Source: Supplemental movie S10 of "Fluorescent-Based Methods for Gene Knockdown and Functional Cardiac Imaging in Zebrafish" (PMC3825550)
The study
The authors inject zebrafish eggs (poorly pigmented nacre line, 1-4-cell stage) with a morpholino against tnnt2a, the cardiac troponin T gene, mixed with a control morpholino carrying the red fluorophore lissamine. The lissamine fluorescence intensity (FI) of each living embryo serves as an estimate of how much morpholino it received. They then examine the heart.

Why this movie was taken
It is one of a set of embryos with low, intermediate or high FI, filmed alongside embryos given control morpholino. This embryo received 10 µM tnnt2a-MO2, which blocks translation and is a high dose in this study, and belongs to the low-FI class. It is filmed at 60 h post-fertilization. Single greyscale bright-field view focused on the pericardial area, on an inverted microscope; no fluorescence is shown here. 111 frames; no clock or scale bar is printed, and the frame interval of this file is not stated.

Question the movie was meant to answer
What are the form and movement of the heart in a low-FI embryo given this morpholino?

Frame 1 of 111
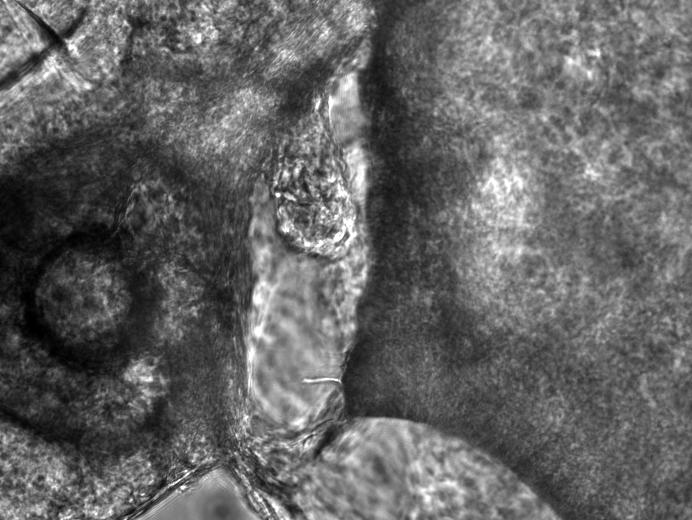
The heart of this 60-hour zebrafish embryo lies in the pericardial cavity, between the head, with its dark-rimmed eye, and the large yolk. By this age a normal heart has looped, placing the atrium beside the ventricle, and contraction passes from atrium to ventricle to drive blood into the outflow tract. In each cardiomyocyte, troponin T anchors the troponin complex to tropomyosin on the thin filament, so that calcium can release the block on myosin and the sarcomere can shorten. Loss of tnnt2a in other work gives a non-contractile "silent heart" that fails to assemble sarcomeres; such embryos survive for an extended period without blood flow because they are small [PMC10801847]. The movie therefore asks how much contraction remains when a translation-blocking morpholino is injected at a high dose but low lissamine signal suggests this embryo received little of it.

Here the heart shows a compact, rounded chamber with a coarse, refractile texture, probably the ventricle, tapering toward one end of the cavity. A second chamber is not clearly resolved. Clear fluid fills much of the remaining cavity. In three control-morpholino embryos of the same set the heart nearly fills this space, so the clear fluid here fits mild pericardial oedema, although the viewing angle differs. The cavity is less ballooned than in the high-FI embryo. A single frame cannot reveal whether the chamber is beating.

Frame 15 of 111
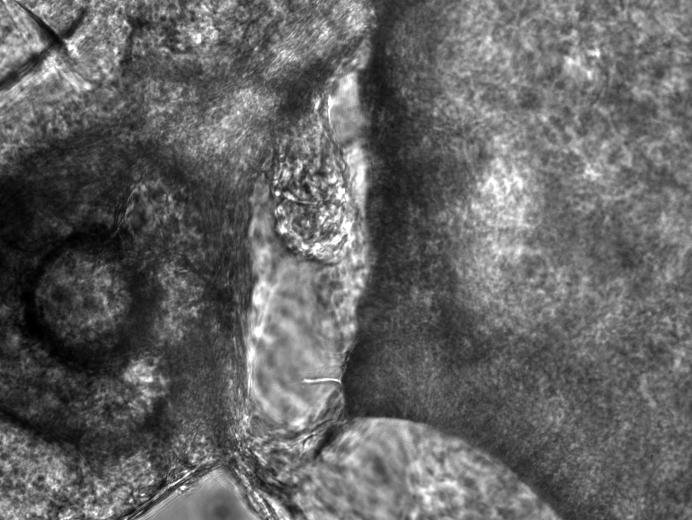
The heart is beating, so this embryo's cardiomyocytes keep enough working troponin T to shorten. The free, rounded end of the chamber retracts while its head-facing wall draws in, and by about frame 7 the end is narrower and more pointed toward the yolk. By the current frame that wall has bulged out again and the end is round. The eye, the yolk edge and the walls of the cavity stay still, so the movement arises in the heart itself and not from a twitch or drift of the body. The change and its return fit one contraction and relaxation, though without a stated frame interval no heart rate follows.

Persistent contraction argues against a complete silent heart and fits a low delivered dose, leaving some tnnt2a mRNA translated. The excursion is small: the head-facing wall moves by about a tenth of the chamber's width. In a control embryo of the same set the wall of the beating chamber moves by roughly a fifth of its width, so this contraction is probably weak. A crease across the chamber is sharper now; it may be a fold or the atrioventricular boundary. Whether blood is ejected is not visible.

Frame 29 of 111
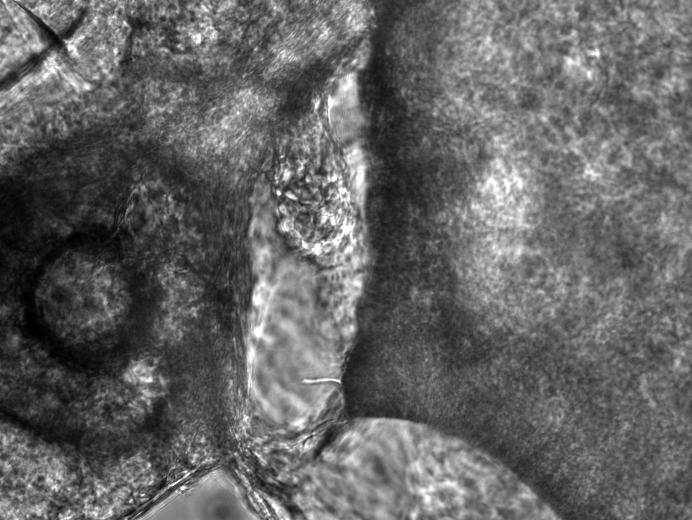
The heart goes through a second cycle of movement, so its beating is repeated and the cardiomyocytes are still being activated in turn. From its rounded, relaxed form, the chamber shortens at its free end and draws in its head-facing wall together. The tip is shortest near frame 21 and the wall is furthest in near frame 23, with the end tilted toward the yolk. The tip then lengthens while the chamber is still narrow, and by the current frame the head-facing wall has moved most of the way back out, so relaxation or refilling is nearly complete.

The deformation is uneven: the free end and head-facing wall move most, while the tapered base hardly shifts. Reduced troponin T could leave such a partial contraction, but tethering at the base or an oblique view could produce the same look. The grainy strip along the yolk just beyond the tip jerks away from the chamber around frames 22-25, just as the tip starts to lengthen, as it did around frames 7-9. That could be an atrium contracting to fill the ventricle, or tissue pushed by the recoiling tip, so atrioventricular order remains unproven.

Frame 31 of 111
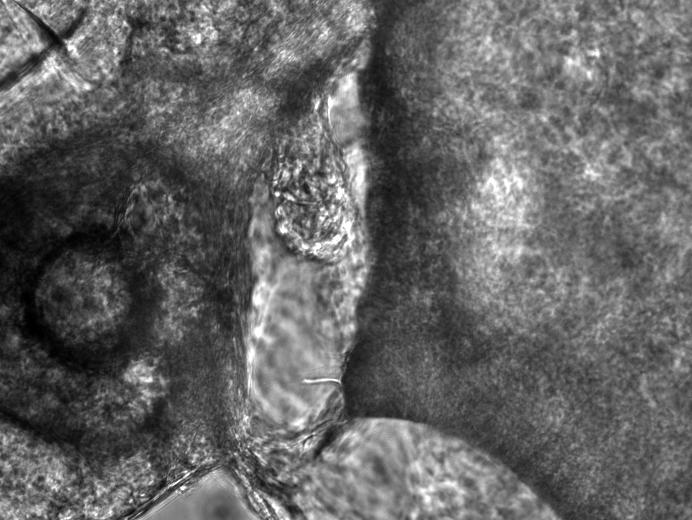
The chamber completes its second relaxation here, supporting the earlier guess that it was only partly relaxed. Its head-facing wall moves outward over two successive frames, and the narrowed, tilted end broadens into a smooth round cap, while the base and cavity walls stay in place. As cardiomyocytes relax, calcium is normally pumped back into the sarcoplasmic reticulum and the troponin-tropomyosin complex again blocks myosin. The wall could then recoil elastically, be pushed out by entering blood, or both; no blood cells can be followed to separate these.

The chamber returns to nearly the same rounded form it had after the first beat, so the movement is reversible and its remaining sarcomeres both shorten and release. The crease across it sharpens again with this form, as it did before. It therefore seems tied to the phase of the beat, as a fold or a boundary between chambers would be, though its identity is still unresolved.

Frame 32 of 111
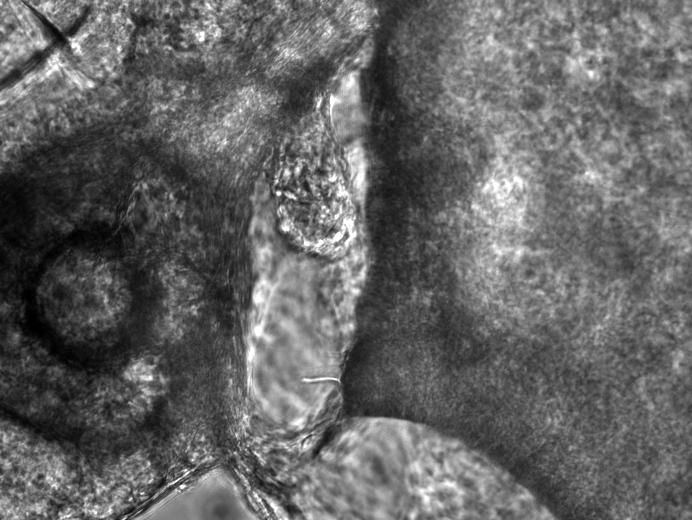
The embryo's body shifts abruptly here, just as the heart begins its third contraction. Tissue around the eye and at the heart's base moves toward the base end of the cavity, and the base tissue also moves toward the yolk. The yolk itself moves less and in another direction. Because the parts move differently, the body has probably bent or tilted, by a small muscle twitch or by settling in its mount; the frames do not show which.

The chamber's free end retracts toward the base and its head-facing wall moves toward the yolk. The wall's step is hardly larger than that of the base, so it is mostly carried along, whereas the tip retracts by more than the base moves. The tip's retraction also comes at the moment expected from the second beat, which started about 15 frames earlier. The heart therefore probably starts early systole on schedule, with calcium reaching thin filaments that still carry some troponin T. The texture inside rearranges and the crease blurs, but a tilt of the body would do this as well as a bunching wall.

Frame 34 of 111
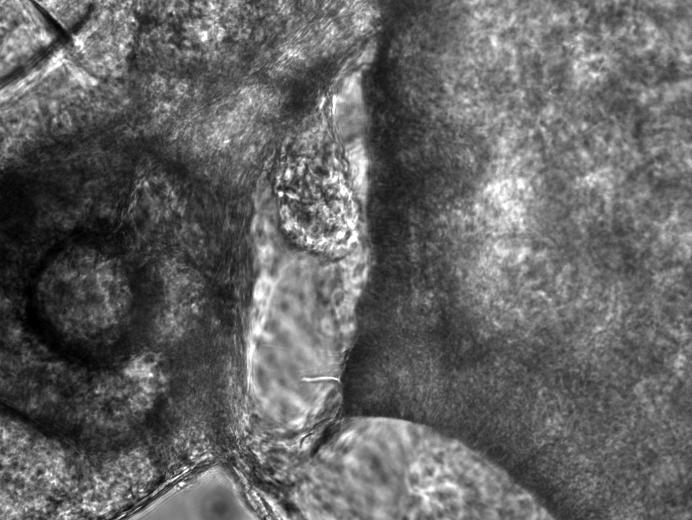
The third contraction goes on while the body keeps shifting. The eye and the head tissue move further toward the base end of the cavity, and the tissue at the heart's base moves toward the yolk, carrying the chamber with it. Over these two frames the chamber's free end retracts further and its head-facing wall and tip move toward the yolk. Roughly half of the sideways movement is shared with the base; the rest is close to what the heart did at this phase of the second beat.

The reading of early systole therefore holds, with cardiomyocytes still shortening as calcium acts on thin filaments that retain troponin T, but tilt toward the yolk cannot be credited to the heart alone. The mottled pattern over the yolk changes because the yolk is also moving, and it does not report circulation. No blood cells are resolved leaving the chamber.

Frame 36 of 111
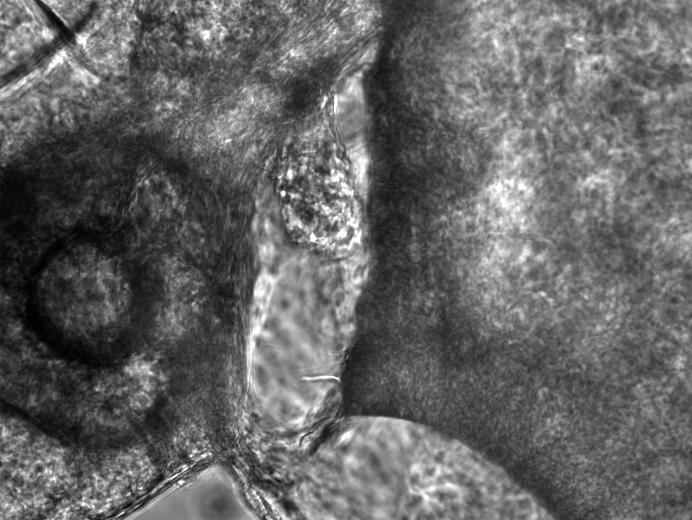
The third contraction continues as the chamber narrows on its head-facing side, while the body shift slows but does not stop. The head-facing wall moves toward the yolk by more than the base does, and the difference matches the step it made at this phase of the second beat. The free end is now near its shortest relative to the base. Cardiomyocytes of the free end and the head-facing side are therefore still shortening together, with myosin working on thin filaments that retain some troponin T.

The eye, the tissue at the heart's base and the yolk all keep moving, in different directions, so the remaining displacement belongs to the body rather than to the beat. The contraction is not visibly disturbed by it, which suggests that pacing and activation do not depend on this change of posture. A faint contour beyond the tip may be the outer surface or lie at another depth. The chamber has not obviously emptied, and no ejected blood can be seen.

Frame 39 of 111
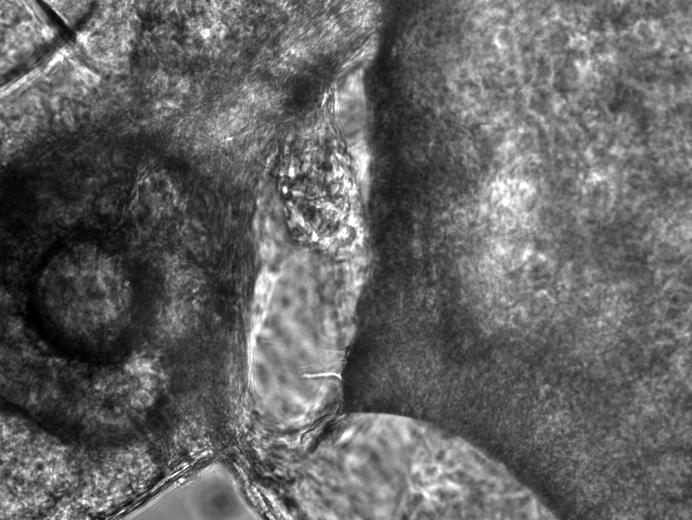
The chamber reaches the narrowest point of its third beat. Relative to its base, the head-facing wall creeps inward and stops near the current frame, leaving a slanted edge and a pointed end like those of the second beat, about 15 to 16 frames earlier. The tip has already begun to lengthen away from the base while the wall is still in. This also happened in the second beat: shortening ends first at the tip, and the side wall stays drawn in a little longer. Cardiomyocytes that release at slightly different times could produce this, as could inflow that reaches the free end first.

The head and the cavity's edge keep moving toward the base end, so part of the apparent tilt is still the shifting body. The coarse texture inside lines up into oblique strands, probably as the wall folds, though a changed viewing depth may contribute. The lumen does not visibly close, and no blood is seen to leave, so effective pumping remains unproven.

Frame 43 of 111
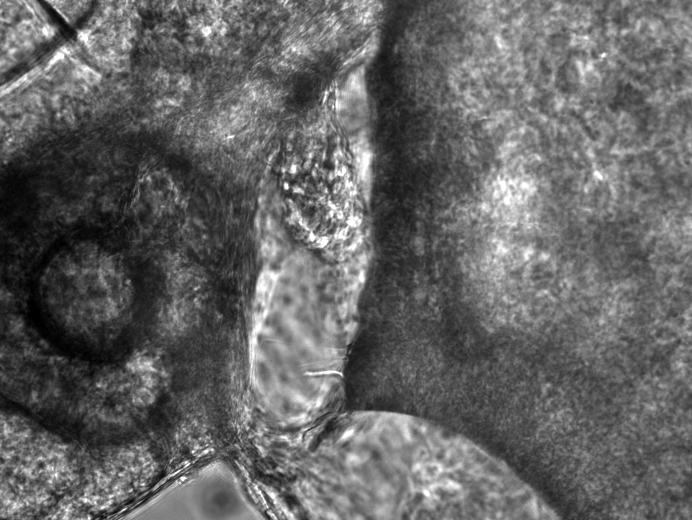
The third relaxation begins, while the body shift reaches its furthest point. Relative to its base, the chamber's free end lengthens and, from about frame 41, its head-facing wall starts to move back out, though the broad, round form has not yet returned. This fits cardiomyocytes letting go as calcium is cleared and the troponin-tropomyosin complex again blocks myosin, with the wall recoiling or being filled.

The eye, the head tissue and the yolk drift by less each frame and are almost at rest by the current frame. They end displaced from where they lay before the shift by roughly a tenth of the chamber's width. The yolk margin has moved away from the head as part of this, so the wider grainy strip between tip and yolk need not mean that an atrium is filling. The strip's usual jerk at the start of refilling is weak here, probably because it overlaps with the body's movement. No blood cells can be followed, so ejection remains unproven.

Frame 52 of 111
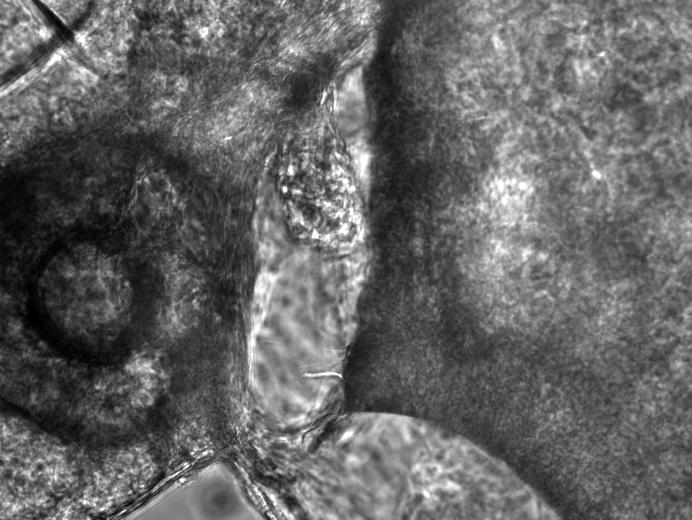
The chamber completes its third relaxation and then contracts for the fourth time, so its rhythm persists through the body shift. The slanted, pointed end first rounds into a smooth cap by frames 45-46 as its head-facing side fills out, fitting cardiomyocytes that release tension while the wall recoils or blood enters. From then on the tip retracts and the head-facing wall draws in together over six or seven frames, and by the current frame the chamber is almost at its narrowest again. A faint contour again lies just beyond the withdrawn grainy material, as it did early in the third beat.

The rounded form recurs about every 15 frames, which suggests a regular pacemaker drive, although the rate in real time is unknown. The head creeps slowly back toward its earlier position, far more gradually than the beat, as a body relaxing after a twitch or settling would do. Enough troponin T remains for repeated shortening and release, but the excursion is small and the chamber does not visibly empty.

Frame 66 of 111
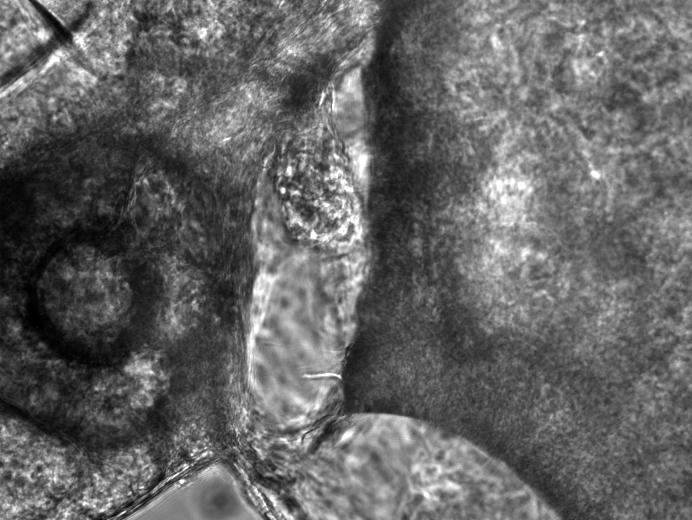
The heart completes its fourth beat and is most of the way through a fifth contraction. The chamber is at its narrowest near frame 53. The tip then lengthens quickly while the head-facing wall is still in, and the wall fills out afterwards, giving a round cap by frames 60-61. From there the tip retracts and the wall draws in together until, at the current frame, the end is again narrowed. A full cycle takes about 15 frames, which supports a steady pacemaker drive and cardiomyocytes that still couple calcium to shortening.

The grainy strip along the yolk jerks away from the chamber and spreads under the tip at frames 52-55, just as the tip begins to lengthen, and returns as the chamber reaches its round form. This timing, at the start of refilling, could be an atrium contracting to fill the ventricle, although a recoiling tip that drags or displaces the strip could look similar. The beat shows no obvious weakening from the previous one, but its stroke remains small and no blood flow is resolved.

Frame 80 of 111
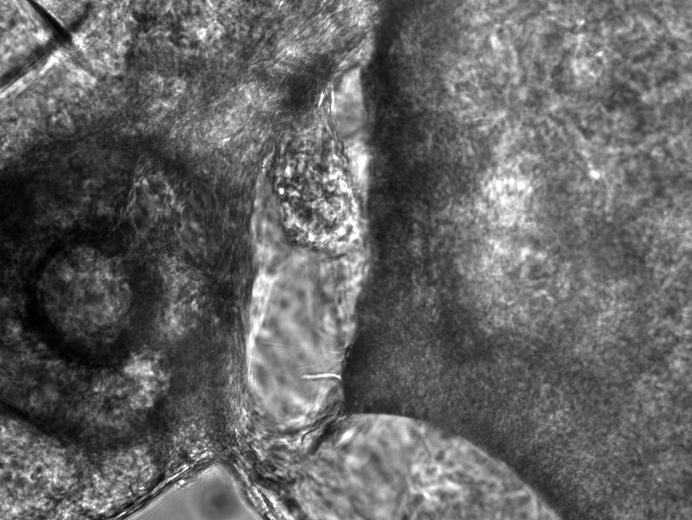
The heart completes its fifth beat and is about halfway into a sixth contraction, so the beat still recurs about every 15 frames without obvious weakening. The chamber is narrowest and slanted toward the yolk at frame 68. The tip lengthens first, then the head-facing wall moves out, with its fastest step just before the round form is reached at frames 75-76. The tip and wall then draw in together again. Contraction and release take similar times, about seven and eight frames, so nothing here shows unusually slow relaxation.

The projected outline of the chamber shrinks by only about 6% at each contraction, so its wall shortens but expels little of what this view can show. The grainy strip beside the yolk again jerks outward and spreads beneath the tip as lengthening begins, and recedes as the chamber rounds out. Its repeated timing fits an atrium contracting as the ventricle fills, although the moving tip may simply displace it. The remaining troponin T therefore supports a regular beat, but neither ejection nor atrial contraction is resolved.

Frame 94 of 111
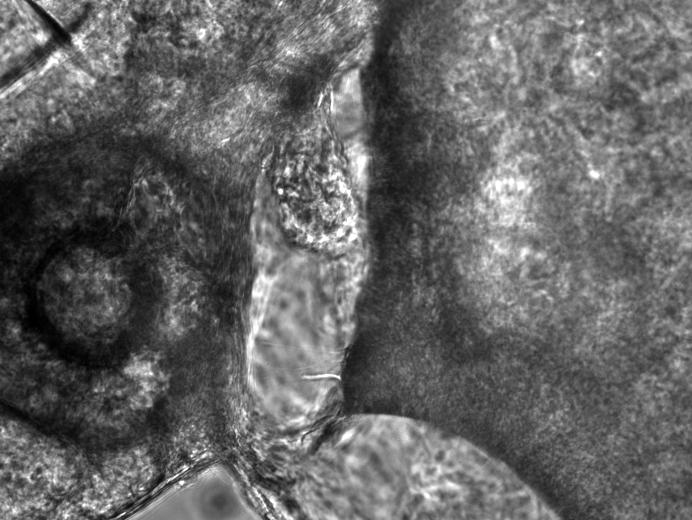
The heart completes a sixth contraction and relaxation and has just begun a seventh contraction, so pacemaker drive and calcium-triggered shortening remain steady at about 15 frames per cycle. The chamber narrows until frame 83. The tip then lengthens while the chamber is still narrow, and the head-facing wall fills out until the end is a round cap at frames 90-91. By the current frame the tip has retracted and the wall is coming in again.

Finer texture appears inside a coarser, brighter rim while the chamber is round. The rim could be myocardium around a lumen. The interior texture returns almost unchanged after each beat, whereas in control embryos of the same set the contents of the heart are rearranged from beat to beat. If this texture includes blood cells, they are rocked rather than replaced; if it is only trabecular or folded wall, flow could go unseen. The grainy strip beside the yolk again spreads as the tip lengthens. The consistent stroke suggests that the remaining troponin T sustains contraction without beat-to-beat failure, although ejection is still unresolved.

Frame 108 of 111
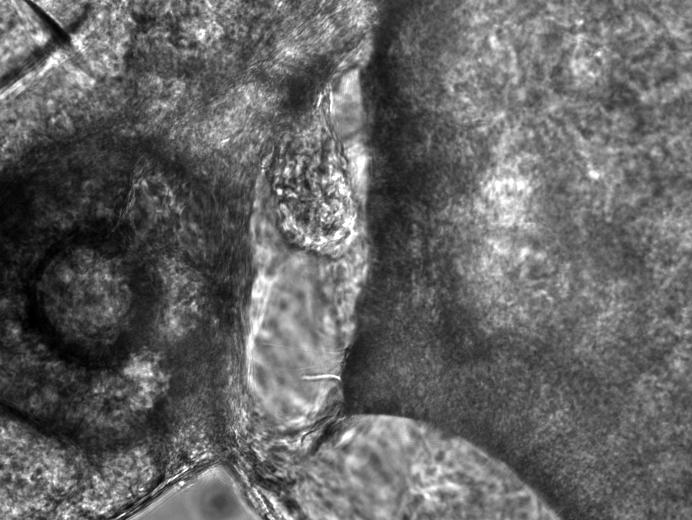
The heart completes a seventh contraction, relaxes fully and has just started to contract again, so the rhythm lasts through nearly the whole movie without visible failure. The tip is shortest at frame 97 and the head-facing wall is furthest in at frame 98, giving a slanted, pointed end. The tip lengthens first and the wall then fills out into a smooth round cap at frame 106. By the current frame both have begun to draw back in. The cardiomyocytes therefore still shorten and release in the same order, as expected if enough troponin T remains for calcium to switch their thin filaments on and off.

The grainy strip again jerks outward and spreads beneath the tip at frames 98-101, when the tip starts to lengthen, and returns as the chamber becomes round. The strip follows the ventricle's refilling rather than its contraction, but its identity as atrium is still uncertain. Low delivered morpholino probably explains the preserved beating, although this movie measures neither dose nor protein. The cavity has not enlarged, and atrioventricular order and effective blood flow remain unresolved.

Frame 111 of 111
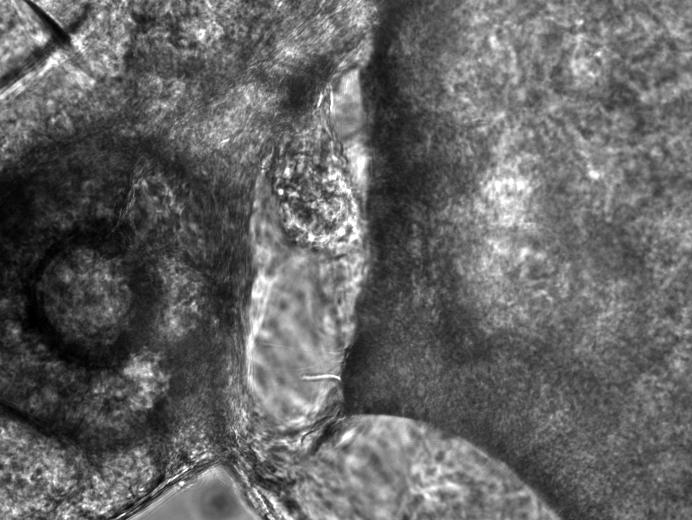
The chamber's eighth contraction continues as the movie ends. From the nearly round form, its free end retracts toward the base while the head-facing side draws in and the end leans toward the yolk. The two changes run together at a steady pace, and the wall is still moving in at the last frame, so this contraction is cut off before its narrowest point. The smooth rim around the finer interior breaks up into coarser texture, as a bunching wall or shifting contents would produce. The base and eye stay almost still, so the heart itself moves.

The return of this phase after about 15 frames supports steady pacing. This low-FI embryo therefore has a compact, regularly beating heart rather than a silent one, probably because enough troponin T escaped knockdown. Its stroke is small beside that of control embryos of the same set, and whether it moves blood remains unproven here.

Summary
The heart works as a pump in which a pacemaker signal triggers calcium release. Calcium acts through troponin, held to the thin filament by troponin T, to let sarcomeres shorten. Complete tnnt2a loss in other work gives a silent heart [PMC10801847]. Here the heart keeps beating at 60 h. One compact chamber, probably the ventricle, reaches its narrowest form seven times (near frames 7, 23, 39, 53, 68, 83 and 98) and is in an eighth contraction at frame 111. Each cycle takes about 15 frames; real rate is unknown. In each beat the rounded free end retracts and the head-facing wall draws in together. The tip then lengthens first, and the wall fills out after it; narrowing and release take similar times, about seven and eight frames. Between frames 31 and 43 the embryo's body also shifts, head and yolk moving in different directions, then creeps partly back. That shift adds to the apparent tilt of the third beat but does not disturb the rhythm. The stroke does not visibly fade, and the cavity does not enlarge. The chamber's outline shrinks by only about 6% per beat, and no blood flow is resolved. Enough troponin T probably remains to support contraction.

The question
The movie answers this partly. On movement, it is clear that the heart is not silent: its wall repeatedly narrows and refills, best seen in frames 1-31 and 52-108, outside the body shift. The rhythm is regular, but the wall moves by only about a tenth of the chamber's width, against roughly a fifth in a control embryo. Three controls of the same set beat every 9-10 frames; if the frame interval is the same, this heart is also slower. In the intermediate- and high-FI embryos given the same morpholino no beat is visible, so low FI goes with retained contraction. On form, the visible chamber is compact and rounded, with a tapered base (frames 1, 31). It lies in a cavity with ample clear fluid, unlike the controls, where the heart nearly fills the space; this fits mild oedema. Looping, a separate atrium and atrioventricular order cannot be established. This movie shows neither lissamine nor troponin T, and each class is represented by very few embryos.

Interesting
First, the texture inside the chamber returns almost unchanged after each beat, whereas in controls it is much more rearranged. The beat may rock its contents rather than pump them, with partial troponin T loss weakening the stroke but not the pacing. The texture could instead be only wall, with flow unseen. Confidence is moderate for the pattern, low for the cause. Tracked labelled blood cells would test ejection.

Second, the tip lengthens before the head-facing wall fills out (frames 67-76, 82-91, 97-106). This may reflect the order of release or inflow that reaches the free end first. The sequence is fairly secure, its cause uncertain. High-speed calcium imaging alongside wall tracking would separate them.

Third, the grainy strip beside the yolk jerks away from the chamber once per beat, just as the tip starts to lengthen (near frames 7-9, 22-25, 52-55, 68-70, 83-85 and 98-101). It could be an atrium contracting to fill the ventricle, or tissue displaced by the recoiling tip. The timing is secure, the identity is not. An atrial myosin reporter would identify it, and its timing could then be compared across lissamine classes.

